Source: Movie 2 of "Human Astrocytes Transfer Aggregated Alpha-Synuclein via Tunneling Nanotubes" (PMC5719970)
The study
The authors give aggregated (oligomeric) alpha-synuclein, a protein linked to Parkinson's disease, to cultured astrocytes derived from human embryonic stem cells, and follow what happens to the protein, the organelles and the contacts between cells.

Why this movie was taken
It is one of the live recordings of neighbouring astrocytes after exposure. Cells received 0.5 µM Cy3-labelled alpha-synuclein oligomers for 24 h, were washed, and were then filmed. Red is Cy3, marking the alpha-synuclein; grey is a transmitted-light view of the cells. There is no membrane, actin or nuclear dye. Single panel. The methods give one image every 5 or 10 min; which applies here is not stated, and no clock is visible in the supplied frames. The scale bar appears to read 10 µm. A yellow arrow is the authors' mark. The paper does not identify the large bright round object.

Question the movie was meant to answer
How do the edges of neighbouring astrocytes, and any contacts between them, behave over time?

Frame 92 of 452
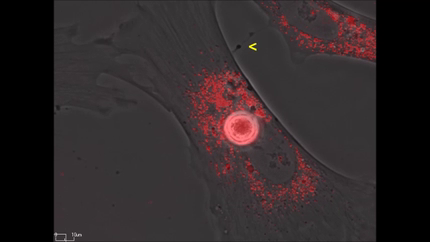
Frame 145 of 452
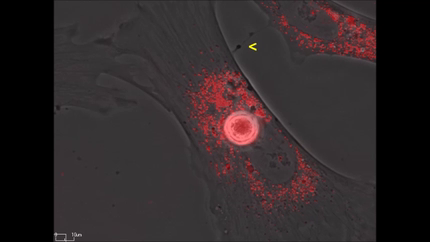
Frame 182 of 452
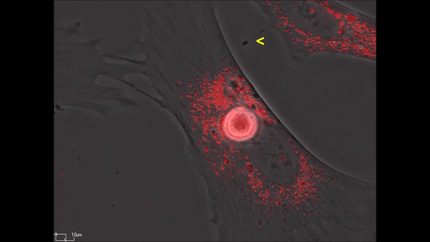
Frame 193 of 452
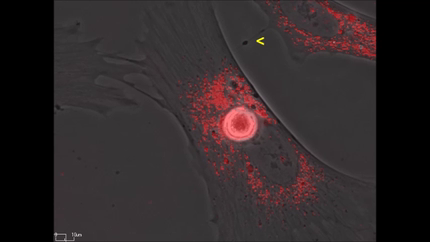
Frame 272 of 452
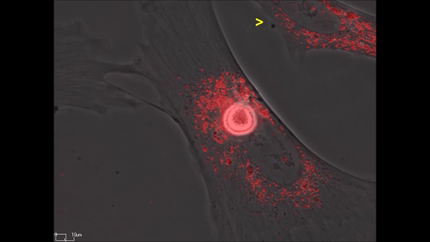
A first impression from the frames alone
A mostly Cy3-poor dark body crosses a thin intercellular strand, covering about 4 µm and then about 17 µm in the next held step. Seen: the body is next to the central cell's margin in the frame 92 hold, out in the gap at 182, at the second cell's margin at 272, and gone at 362. The authors' close-up, as recorded in the notes, puts one small Cy3 punctum on it and a line still trailing at 272. Transfer along tunnelling nanotubes is the authors' interest, so the crossing itself is expected. The unusual points are that most of the 2-3 µm body is unlabelled although it comes from a heavily loaded cell, and that its progress is uneven. Inference: it may be a membrane bulge or a droplet, mitochondrion or vesicle cluster that takes one loaded endolysosome along, so the labelled protein could be a passenger rather than the main cargo. Uneven speed could mean motor-driven runs, or a bulge sliding down a membrane-tension gradient.

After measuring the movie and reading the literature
Mostly unlabelled blob crosses between two astrocytes
In one event seen in three images, a dark blob about 2 µm wide moves along a thin thread from one astrocyte to the edge of its neighbour with only a small dot of visible labelled alpha-synuclein; the paper shows this event as protein transfer, and what the blob is and what drives it are untested.

What cannot be tested comes first. This is one event in three images, with no organelle or membrane dye, so the body's identity, its place inside the strand, its entry into the neighbour and its driving force are inferred.

Two alpha-synuclein-loaded astrocytes face each other across a gap. The 452 frames hold five images, the first four timed by the figure at 2h40 to 3h10 in 10-min steps. A dark body lies on a thin strand beside the central cell at 2h50, further out at 3h00, and at the second cell's margin at 3h10.

The observation holds. The body is about 2 µm wide and moves 3.7 µm and then 15.4 µm, without meaningful stage drift. The close-up of the same event gives the same fourfold ratio after correction. A second swelling ahead of it moves about 5.8 µm in the first interval and has no Cy3 in two of two images.

A bright punctum lies on the body in three of three images; at 3h00 it fills 14% of it, and the rest is no redder than the gap. The measured gap holds at most one other red speck, a fixed one, so chance overlap is unlikely. Weak label below the display threshold remains possible.

Two results went against my reading. A dark donor body that disappeared as the travelling body appeared looked like its source, but such bodies often go unmatched over 10 min (4-6 of 10 matched for that interval), so that hint is withdrawn. And the line left behind at 3h10 has no detectable donor end. Pure recoil is weakened by the strand reaching the donor halo at 3h00 and by the collinear line after the body has passed, but release at the donor end is not excluded. The similar line in the last image may partly be a compression ghost.

Uneven progress is two numbers from one event and does not favour motors over tension. A faint line already present at 2h40 makes formation within ten minutes less certain.

The paper shows this event in Fig 4B, with the small red dot visible but its small share of the body not discussed in passages read. By eye, its 2h50 close-up repeats the 3h00 image. Travelling gondolas on nanotubes, bulges around cargo and alpha-synuclein inside transferred lysosomes are known. The one independent movie shows strongly red cargo. I judge it a new case of a known kind, of low interest.

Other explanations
1. Strand released at the donor end and shortening towards the receiver, carrying both swellings (0.22). For: donor-side tent at 2h50 gone at 3h00; donor end undetected at 3h10 and 3h20; both swellings move to the receiver and an elastic thread could move them by different amounts. Against: strand still reaches the donor halo at 3h00; collinear line persists after the body has passed. A trailing thread or footprint could leave that line, so this is weakened, not excluded.
2. Large extracellular vesicle or debris riding on the outside of the thread (0.17). For: large astrocyte vesicles move on neurites at 0.011-0.412 µm/s; our fast step averages 0.026 µm/s. Against: body spindle-shaped and continuous with the strand at 3h00; those vesicles are up to 1 µm.
3. Mainly alpha-synuclein, with its Cy3 hidden by thresholding or quenching (0.08). Against: body at background beside its own bright punctum. Needs raw data.
4. Free debris or edit artefact (0.03). Against: on the strand in both mid-gap images; fixed specks rule out stage drift.

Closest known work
Nearest: PMC6627088 (opened at passages): review of gondola-like swellings travelling along membrane tubes and fusing with the membrane, and gondolas on TNTs between urothelial cells. Same form; differs in cells and lacks alpha-synuclein. Left as new: one astrocyte example with a small Cy3 punctum on an otherwise unlabelled body.
PMC5719970 (source, opened): same event, read as alpha-synuclein transfer.
PMC6334941 (opened at passages): bulges occur where an enclosed object is wider than the tube; models its mobility against tension.
PMC7018976 (opened at passages): beads, often several, along a nanotube; membrane theory.
PMC8291706 (opened at passages): alpha-synuclein fibrils pass through TNTs inside lysosomes, so travel in an organelle is known.
PMC8527836 (opened at passages): microglia pass labelled alpha-synuclein along thin and thick connections; size and velocity measured.
PMC8275823 (opened at passages): large astrocyte vesicles moving outside neurites; supports rival 2.
PMC13599109, PMC10195781 (found, not opened): alpha-synuclein and TNTs in astroglia and neuron-microglia pairs.

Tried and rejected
452 frames as a time series: only five images. Raw Movie 3 displacements: need the 16-px crop correction. Donor-body origin: withdrawn after the turnover control. Donor bodies as a Cy3 comparison: many dark spots read Cy3-free, others fully red, but the detector also hits the cell margin and shaded areas, so no fraction is claimed; Cy3-poor dark structure is not shown to be unusual in these cells. Compression ghost as the 3h10 line: the far darker body and swelling of the preceding image leave no trace (0.55, 0.36 against -29), and contrast does not decay. For 3h20 a ghost is less securely excluded: residual noise correlates with the image before it (up to 0.29), so that line carries little weight. Phase-correlation registration failed on a library error; specks used instead. Automatic line scan hit the arrow in image 3 and fits the kinked strand of image 2 poorly; those two rely on direct view or profile.

